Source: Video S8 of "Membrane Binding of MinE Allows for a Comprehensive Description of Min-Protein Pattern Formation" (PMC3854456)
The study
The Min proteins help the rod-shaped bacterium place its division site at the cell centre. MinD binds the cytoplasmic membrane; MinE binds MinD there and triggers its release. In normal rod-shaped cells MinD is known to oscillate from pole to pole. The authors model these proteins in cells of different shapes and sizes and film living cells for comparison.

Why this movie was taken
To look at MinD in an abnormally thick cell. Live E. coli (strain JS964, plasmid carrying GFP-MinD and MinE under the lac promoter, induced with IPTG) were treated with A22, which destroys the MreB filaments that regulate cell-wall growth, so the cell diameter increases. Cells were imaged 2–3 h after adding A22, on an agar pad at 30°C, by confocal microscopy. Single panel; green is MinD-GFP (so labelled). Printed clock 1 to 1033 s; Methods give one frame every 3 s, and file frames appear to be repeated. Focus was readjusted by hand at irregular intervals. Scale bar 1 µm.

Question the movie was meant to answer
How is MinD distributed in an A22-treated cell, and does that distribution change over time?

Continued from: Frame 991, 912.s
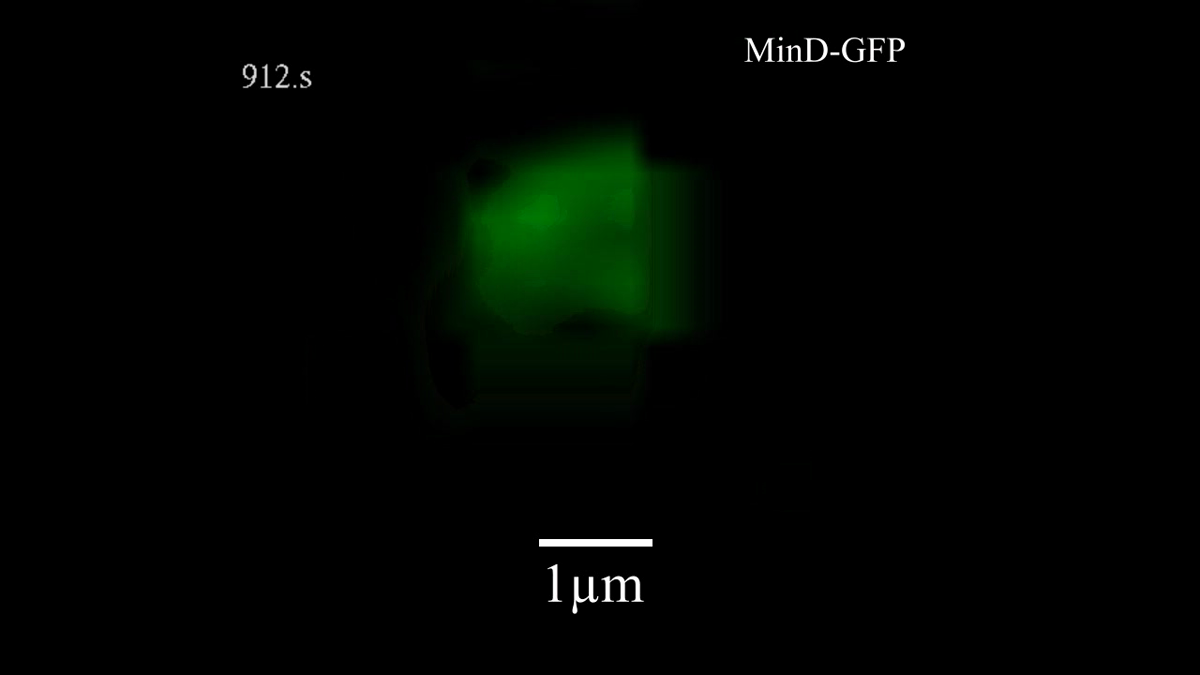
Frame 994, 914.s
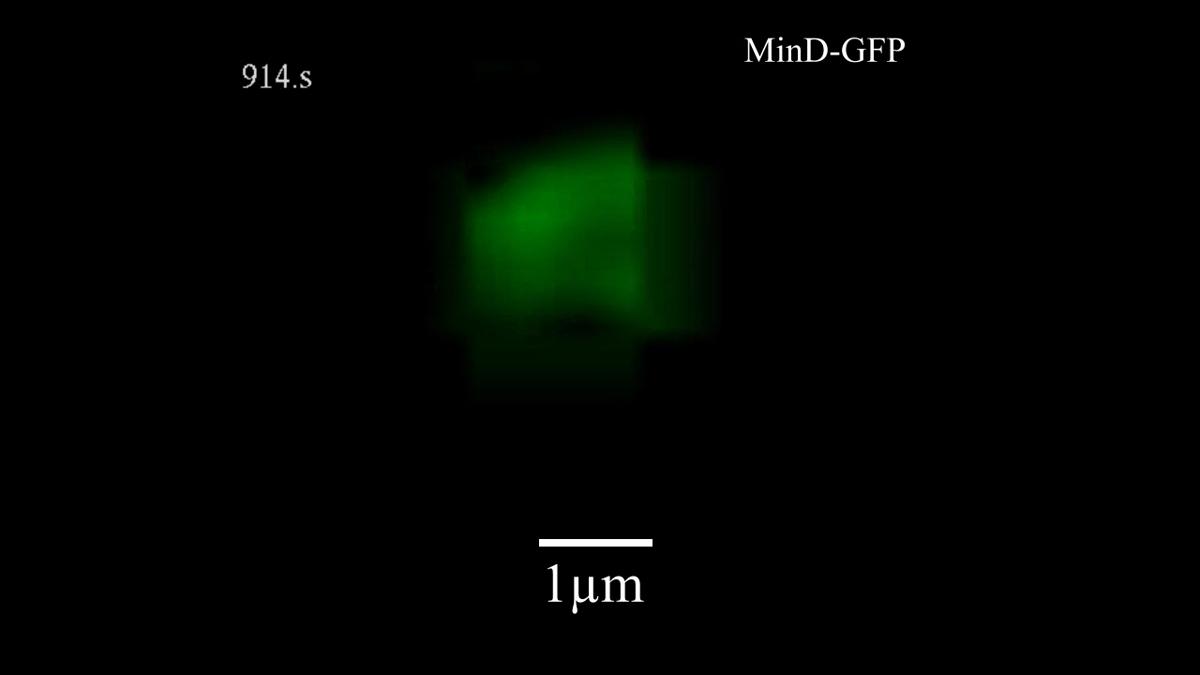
MinD has not visibly redistributed in these 2 s: it still fills the original half as a dim, diffuse zone, slightly stronger toward one shoulder, and the opposite half remains nearly empty. The small smoothing of the signal is no larger than compression would produce, and with one acquisition about every 3 s this may even be the same exposure, so it cannot show that the diffuse state is stable.

MinD has therefore not yet concentrated into a bright cap at the original end. Probably much of it is still cytoplasmic or only thinly bound, before cooperative binding builds the cap. However, freely diffusing MinD should spread through the whole cell within seconds, so a haze confined to one half points to a substantial share on membrane, perhaps above or below focus. That makes my 912 s suggestion of mainly cytoplasmic MinD less likely than the out-of-focus membrane alternative.

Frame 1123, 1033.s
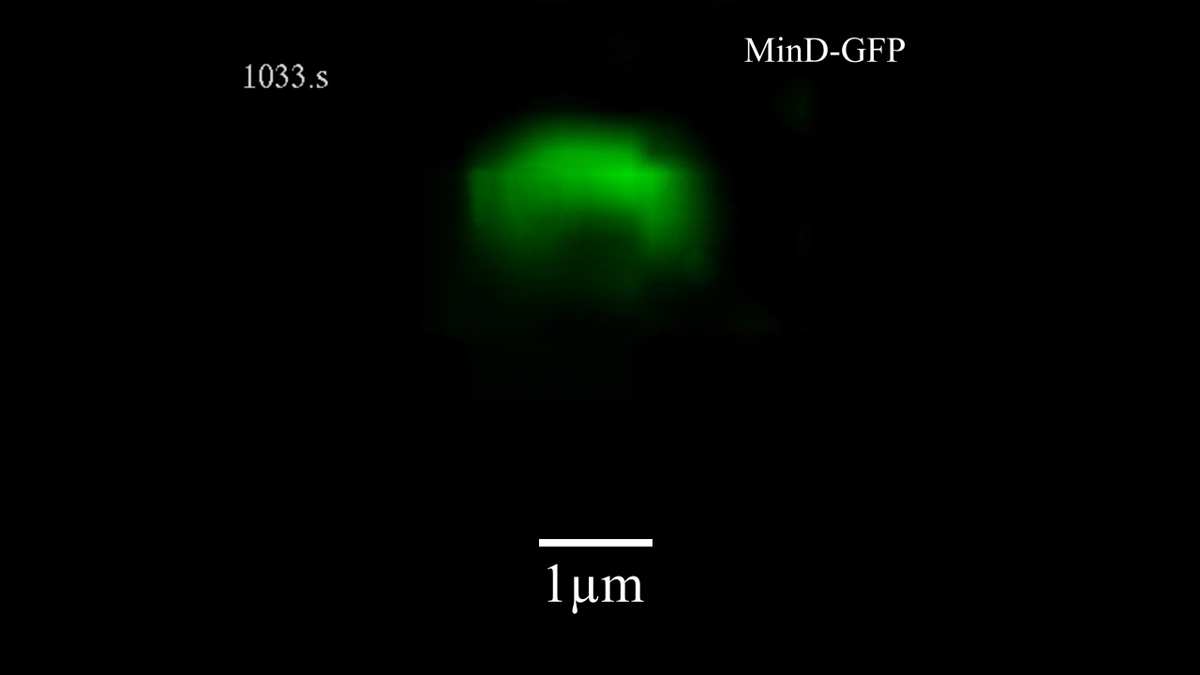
MinD has rebuilt a bright cap over the original end and kept it there for about 110 s, with no new crossing before the movie ends. The change from diffuse zone to cap was abrupt: at 915 s the whole zone brightened in one step, peaking on the shoulder opposite the one that led at 914 s, and by 923 s it was a cap with an arm on each flank. That side stayed strongest while the other arm weakened by 954 s and partly recovered by 1013 s. By 1033 s both arms are shorter and the opposite half is still nearly empty.

The in-plane signal rose by about half in that single step, so refocusing probably contributed much of the brightening, and cooperative rebinding of MinD, already in this half, the rest. MinE may now be trimming the cap's edges without yet overtaking rebinding.

The roughly 165-180 s rhythm I described does not hold here: departure was due near 980 s. The other long stay, from about 166 to 255 s, followed the only return clearly made along the favoured flank, but two cases cannot show a link. Overall, MinD in this cell keeps switching between two ends, with variable routes and dwell times.

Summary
MinD binds the membrane cooperatively until MinE, unseen here, drives its release. Released MinD can then rebind elsewhere, probably where MinE is sparse. In this swollen *E. coli*, whose MinD signal outlines a cell about 3.4 µm long and 2.5 µm wide, MinD began as a cap at one end and switched to the opposite end by about 76 s. It returned along the same flank at 121–144 s and stayed at the original end until after 255 s. Then, over seven successive crossings (near 275, 369, 458, 545, 625, 704 and 802 s), it kept one sense of travel: it left the original end by one flank and came back by the other. The crossings near 704 and 802 s passed through a more dispersed state. The return near 906 s was also dispersed and had no clear route, and MinD then remained at the original end until 1033 s. Mid-movie cycles took about 165–180 s, against roughly a minute in normal-sized cells in other work (PMC6117030). MinD stayed about a minute or longer at each end, whereas its fastest crossings took 10–20 s, with dimming and haze that fit passage through the cytoplasm.

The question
MinD is polarized at most times, and its distribution clearly changes. During its stays, bright MinD occupies about a third of the visible cell edge, and it repeatedly swaps between two ends: the original end at 1 and 1033 s, the opposite end at 497 s, and intermediate states at 374 s (flank) and 701 s (dispersing). The movie answers this clearly for one cell. I read it as end-to-end switching along a modest long axis, combined from about 255 to 805 s with stepwise circulation in one sense: MinD also crept the same way around the edge during most stays in that period. The circulation was neither present at the start nor kept to the end. One optical plane, no membrane marker and manual refocusing limit this; abrupt jumps of the whole signal near 365 and 915 s are probably partly focus changes. With no untreated cell shown, the effect of A22 is not tested.

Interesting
1. MinD waits long and crosses fast. Cap loss may need MinE to pass a threshold, after which release runs away. The timing is fairly certain, the mechanism a guess. Imaging MinE together with MinD, at fixed focus, would test whether MinE accumulates before departure.

2. MinD reversed direction once early, kept one sense of travel for seven crossings, then lost it. In other work, spherical mutants change oscillation direction and MinD sometimes glides along the membrane, which a model with molecular noise reproduces (PMC1484588). Here the rounded cell may allow two nearly equivalent routes, with residual MinE on the trailing side biasing the choice until noise resets it; a slight asymmetry in shape could also do so. I am fairly sure of the run of crossings, less so of the one near 802 s, and unsure of the route near 906 s. Fast three-dimensional imaging with a membrane marker, in many cells and in moulded chambers of known shape, would help.

3. MinD appeared as a separate patch across from the advancing arc near 627 and 804 s, and by 631 s the first had merged with the arc. Near 464–468 s the same flank filled as a lobe joined to the arc. The patches could be second seeds fed from the cytoplasm. I am only modestly sure, because compression and focus distort patches. Uncompressed imaging, with photoactivated MinD on the old cap, would show whether its molecules arrive there.

